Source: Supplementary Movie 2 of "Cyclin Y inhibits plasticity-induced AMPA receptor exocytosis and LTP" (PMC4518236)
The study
The authors change the level of CCNY, a cyclin family protein present in neurons, in cultured rat hippocampal neurons and slices, and test what it does in AMPA receptor trafficking and synaptic plasticity.

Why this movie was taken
It compares dendritic spines of live cultured neurons in two conditions. Left: CCNY knockdown (shCCNY, shRNA with mCherry). Right: knockdown plus shRNA-resistant CCNY (shCCNY + Rescue). Both express SEP-GluA1, an AMPA receptor subunit carrying a pH-sensitive GFP that is quenched at low pH, so the signal mainly reports receptor at the cell surface. Only SEP intensity appears to be shown, in pseudocolour (apparently purple/blue low, red high). Glycine (200 µM, 3-5 min, Mg2+-free solution), a culture model of LTP, is marked by "Gly"; normal imaging solution follows. Frames are maximum projections of spinning-disk confocal stacks, taken at 32 °C. Printed clock (min:sec) runs from 00:00 to 30:19; no scale bar in the frames shown.

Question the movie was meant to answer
Does SEP-GluA1 fluorescence in spines change over time around glycine stimulation, and does it differ between knockdown and rescue neurons?

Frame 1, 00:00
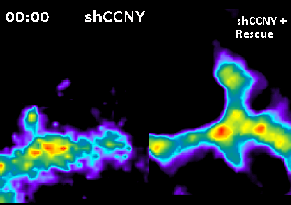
Each panel shows a stretch of hippocampal dendrite with spines, the small protrusions that usually receive one excitatory synapse each. AMPA receptors in the spine membrane carry most fast glutamate current, so synaptic strength depends on how many are held there. Receptors cycle between recycling endosomes and the surface, diffuse along the membrane and are trapped at the postsynaptic density. SEP-GluA1 is quenched in acidic endosomes and fluoresces once exposed at the surface, although receptor in the near-neutral ER can add some shaft signal.

Glycine, as NMDA receptor co-agonist without Mg2+ block, should let synaptic activity drive Ca2+ entry; in other work this promotes GluA1 exocytosis and spine enlargement. The test is whether lowering CCNY alters that response and whether resistant CCNY reverses the change.

No "Gly" mark is present, so this is baseline. The knockdown dendrite bears a small spine on a thin neck; the rescue dendrite bears a larger, thick-necked spine and a stubby protrusion opposite. Both spine heads already hold moderate SEP-GluA1, while the strongest signal lies in the shafts, probably from abundant extrasynaptic receptor plus some ER. With one main spine each, the size difference cannot be assigned to CCNY; change from each spine's own baseline matters.

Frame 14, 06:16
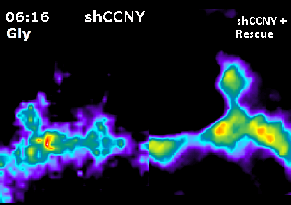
Glycine has now been on for roughly one to two minutes, and neither main spine shows a clear gain of surface GluA1. This is early: NMDA receptor Ca2+ entry takes seconds, but in other work the kinase signalling, endosome exocytosis and receptor capture that follow build up over minutes.

The rescue spine head keeps moderate SEP-GluA1 but carries about a fifth less in total than at the start. Most of that loss came just before glycine, so it is not a response to it. The neck varies in width, as actin-driven spine motility might produce. The stubby protrusion opposite had also largely lost its signal before glycine; retraction, receptor loss or drift out of the imaged stack could explain it.

The knockdown spine's SEP-GluA1 spreads over a broader area without a brighter core. The total rose by about a quarter, but it began rising by 03:45, before glycine, so it may be spontaneous remodelling. Farther along the same shaft a faint bump has held slightly more signal since 05:01; this may be a protrusion beginning to fill, or noise. The knockdown shaft dimmed mostly before glycine, possibly through bleaching or focus drift, so its baseline is not stable.

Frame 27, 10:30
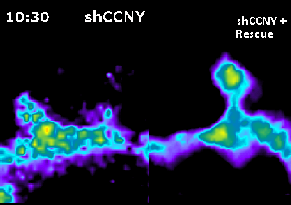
Glycine has ended, and the clearest spine change during it is on the knockdown dendrite, where a second protrusion has begun to carry surface GluA1. It is distinct at 07:16 to 08:17, nearly fades by 08:47 to 09:17 and partly returns by 10:15. Outgrowth with receptor entry could produce this; movement into the imaged stack, as the dendrite drifts, is the main alternative. The original knockdown spine is patchier and holds its early modest rise without adding to it.

The rescue spine's SEP-GluA1 rose to a peak at about 07:16, slightly above its starting level, then fell back. That could be brief receptor insertion that was not retained, but a single peak may also be fluctuation.

The rescue shaft lost about a third to a half of its SEP-GluA1 in one step between 07:31 and 08:01 and stayed dimmer, while the head lost much less. The head is thus enriched relative to the shaft, mainly through shaft loss. A time point is skipped exactly there, so refocusing or tilt is a strong candidate; Ca2+-linked acidification of the cytoplasm and ER, known from NMDA receptor stimulation, or extrasynaptic endocytosis could add to it. Uniform bleaching fits poorly. In other work potentiation persists or builds after washout, so the coming minutes matter more.

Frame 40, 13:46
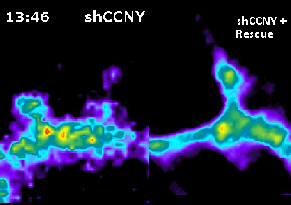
The second knockdown protrusion refills with surface GluA1 after washout and now keeps a low, fairly steady signal. It brightens from about 11:15, peaks around 11:30 to 12:00 and loses its core afterwards, but stays well above its pre-glycine level through 13:46. Gradual receptor entry into a growing spine fits this, though slow movement into the imaged stack is not excluded. The original knockdown spine's patches merge into a more continuous head with no strong core, which may be remodelling rather than potentiation. Shaft hotspots shift between frames, probably largely noise.

The rescue spine again gains surface GluA1 without keeping it. Its head brightens to a peak at about 11:30 to 12:00, then falls back by 12:30 and ends with a smaller bright core than at 10:30. This second transient fits receptor insertion followed by escape or endocytosis, but spine movement through the focal planes could also produce it. A faint, intermittent extension at the head's tip may reflect actin-driven motility.

The rescue shaft regains part of its SEP-GluA1, so its earlier drop was at least partly reversible. Refocusing, ER pH recovery after glycine or receptor return could explain this. The head's enrichment over the shaft therefore shrinks.

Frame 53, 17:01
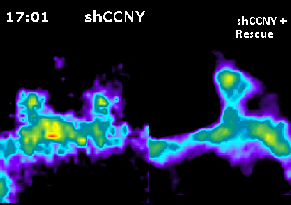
The knockdown dendrite is now gaining surface GluA1 in both of its spines. The second protrusion, dim at 13:46, strengthens from 14:31 to 15:01, forms a distinct head on a neck by 16:16 and ends with a bright core. The original spine is at its highest so far at 14:01 to 15:01, nearly half above its pre-glycine mean; its head core weakens at 16:01, but the spine as a whole stays above baseline. Receptor insertion and capture in growing spines, several minutes after washout, would fit, as in glycine potentiation elsewhere. The shaft brightens by only about a tenth, so the larger spine gains are unlikely to be a simple change in overall brightness, though movement into the stack could still help the second protrusion.

The rescue spine mainly recovers from a dip. After a low at about 14:16 its head broadens unevenly and has a stronger core at 16:31, but its total stays below both its pre-glycine level and its 12:00 peak, so this is not net receptor gain. The shaft at the neck base dims slightly while the thicker shaft beside it stays bright. The tip extension lengthens around 15:01 to 15:31 and then shortens, consistent with actin-driven motility.

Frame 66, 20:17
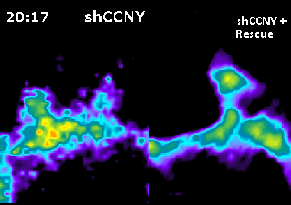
The knockdown dendrite keeps most of the surface GluA1 its spines have gained, while their bright cores come and go. The second protrusion loses its core at 17:31, recovers around 18:02 to 18:32, and is weaker and patchier at 19:02 and 20:17; averaged over the interval it nearly holds its 17:01 level, several times that before glycine. The original spine's core also disperses and reforms, yet its total stays about a quarter to a third above baseline, with a broader, thick-based signal at 20:17. Retained receptor whose position within a small spine shifts from frame to frame would fit, as would noise in a weak signal.

The rescue spine holds its surface GluA1 but adds no more: its head stays well defined, slightly below its pre-glycine level, while the core dims at about 18:32 and 19:47 and recovers by 20:17. At 18:32 the neighbouring thick shaft brightens as the head's core dims, which argues against a uniform focus change. Continued exchange of receptors, with most retained at the synapse, would fit. The tip extension becomes a broader, faint cap, probably actin-driven remodelling with little receptor in it.

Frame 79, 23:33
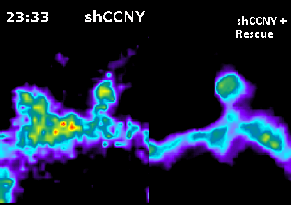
Both knockdown spines reach their highest surface GluA1 so far. The original spine keeps a broad, moderate signal across the interval, roughly half above its pre-glycine mean and over a larger area. The second protrusion regains signal by 20:47, too fast for retraction and regrowth to be likely, so its earlier fading was more probably movement or noise; it ends with a rounded, brighter head on a neck. More than ten minutes after washout, this fits retained receptor in enlarged spines, though some of the original spine's rise preceded glycine.

The rescue spine loses signal instead. Its head core is strong at 21:32 to 22:33, as receptor insertion or capture could produce, then the head loses about a third of its signal in one 15 s step between 22:33 and 22:48 and does not recover by 23:33. Neck and shaft drop in the same step, so a focus or illumination change is the likeliest cause; widespread endocytosis or a change in intracellular pH would hardly be so sudden. The tip extension vanishes in the same step and the head looks rounder, so its apparent shrinkage may be lost faint signal rather than actin remodelling.

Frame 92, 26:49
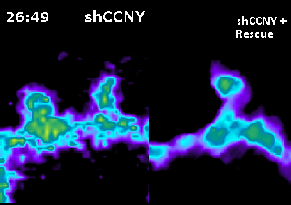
The knockdown spines continue to carry more surface GluA1 than before glycine, so the pair now differs in lasting spine signal. The second protrusion holds its highest average of the movie so far; its core weakens by 24:33, brightens briefly at 25:03, and the protrusion ends elongated and moderate. The original spine slips from its recent high but stays about a quarter above its pre-glycine mean, and brightens along its length at 26:19 to 26:34. The core flashes are probably noise or movement, whereas the raised average fits receptors retained in a grown protrusion, with movement into the stack as the alternative.

The rescue spine stays at the lower level set by the sudden drop before 23:33, about two-thirds of its pre-glycine signal. Its head core strengthens modestly at 24:33 to 25:03, as receptor insertion or lateral capture could produce, then dims and shrinks by 26:49 while the shaft holds. Receptor escape along the neck or endocytosis could explain this, but no directed flow is resolved. The neck's signal joins head and shaft at 25:49 and weakens by 26:19. The tip extension reappears faintly, is longest at 25:49, then shortens, so actin-driven motility probably continues long after washout.

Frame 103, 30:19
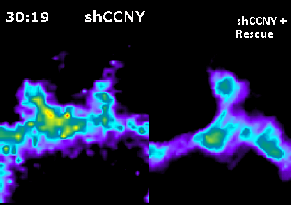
The knockdown spines end above their pre-glycine surface GluA1, while the rescue spine ends below its own. The second knockdown protrusion fragments and dips at 28:19 to 29:04 and again at 29:49, recovering between, yet on average still carries several times its starting signal. The original spine stays about a quarter above baseline; its head tip is dim at 30:19, with signal concentrated toward its base. Bright patches in the shaft beneath it flash at 27:19 and shift position later, but the shaft as a whole is no brighter than before, so a shaft-wide receptor gain does not explain what the spines hold. Retention of receptor in grown spines fits, with noise and slow movement through the stack as cautions.

The rescue head shows no real refilling: it dips at 27:19, brightens briefly at 27:34, stays level through 29:19, then dims and shrinks by 30:19. The shaft at its neck base stays fairly bright, so a uniform focus loss explains this last fall poorly; receptor exchange or head movement remains possible.

Some 25 minutes after glycine began, the raised signal is in the knockdown spines, not the rescue spine. Testing CCNY's role needs baseline-normalised measurements across many spines and neurons.

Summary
AMPA receptors cycle between acidic endosomes and the surface, diffuse along the dendrite and are held at the postsynaptic density. SEP-GluA1 mainly reports the surface pool, with some signal from the non-acidic ER (PMC2794868). Glycine without Mg2+ should open NMDA receptors; in other cultured hippocampal neurons, five minutes of it left more GluA1 at the surface 30 minutes later (PMC2794868).

At 00:00 the knockdown spine was small and the rescue spine large; both heads held moderate SEP-GluA1. From about glycine onset a second knockdown protrusion filled from almost nothing: distinct at 07:16, a spine with a head by 16:16, and still several times its starting signal at the end. The original knockdown spine broadened, peaked roughly half above its pre-glycine mean around 20:30–23:48 and ended about a quarter above it. The rescue head rose briefly at 07:16 and 11:30–12:00, later fluctuated around a level somewhat below its start, and fell by a third between 22:33 and 22:48 without recovering. Its shaft fell between 07:31 and 08:01 and again at 22:48.

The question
Yes, SEP-GluA1 fluorescence in spines changes over time, and in this pair it differs between conditions: after glycine the knockdown dendrite gains spine signal, by growth of one spine and filling of a second, while the rescue spine ends near 60% of its pre-glycine level. This direction fits CCNY restraining the surface GluA1 gain; independently, mice lacking CCNY show enhanced hippocampal LTP (PMC10005959). The size of the difference is not reliable here. The original spine's rise began before glycine, the second protrusion may partly have drifted into the stack, and much of the rescue loss comes in one sudden step shared with its shaft, so focus, illumination and bleaching exaggerate it. No control-shRNA or unstimulated neuron is shown. In the companion movie a control neuron's weak spine roughly doubled its signal while its shaft dimmed, whereas spines overexpressing CCNY dimmed along with their shaft. The rescue spine thus resembles the overexpressing spines more than the control, which may mean that rescue CCNY exceeds the normal level. There are only one or two spines per condition.

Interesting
First, the rescue shaft lost about a third to a half of its SEP-GluA1 between 07:31 and 08:01 while the head kept most of its signal. Ca2+-linked acidification of the ER or cytoplasm, or selective extrasynaptic endocytosis, could explain this. The drop is clear, but a time point is skipped there, so refocusing is a strong rival. Brief acid and ammonium pulses, with a cytosolic pH sensor, would separate surface, ER and pH effects.

Second, the largest relative gain is in a protrusion that barely carried signal at the start. CCNY binds actin and is reported to restrain structural LTP (PMC10005959), so knockdown might favour spine growth as much as receptor delivery. I am unsure, because drift could bring an existing spine into view. The mCherry channel as a volume marker, in the same stacks, would tell growth and receptor density apart.

Third, the rescue head's early rises, a few minutes apart, could reflect bouts of insertion followed by escape. Some dips coincide with shaft dimming, so this is a guess. Faster imaging with a volume marker, plus blockade of exocytosis or dynamin, would test it.

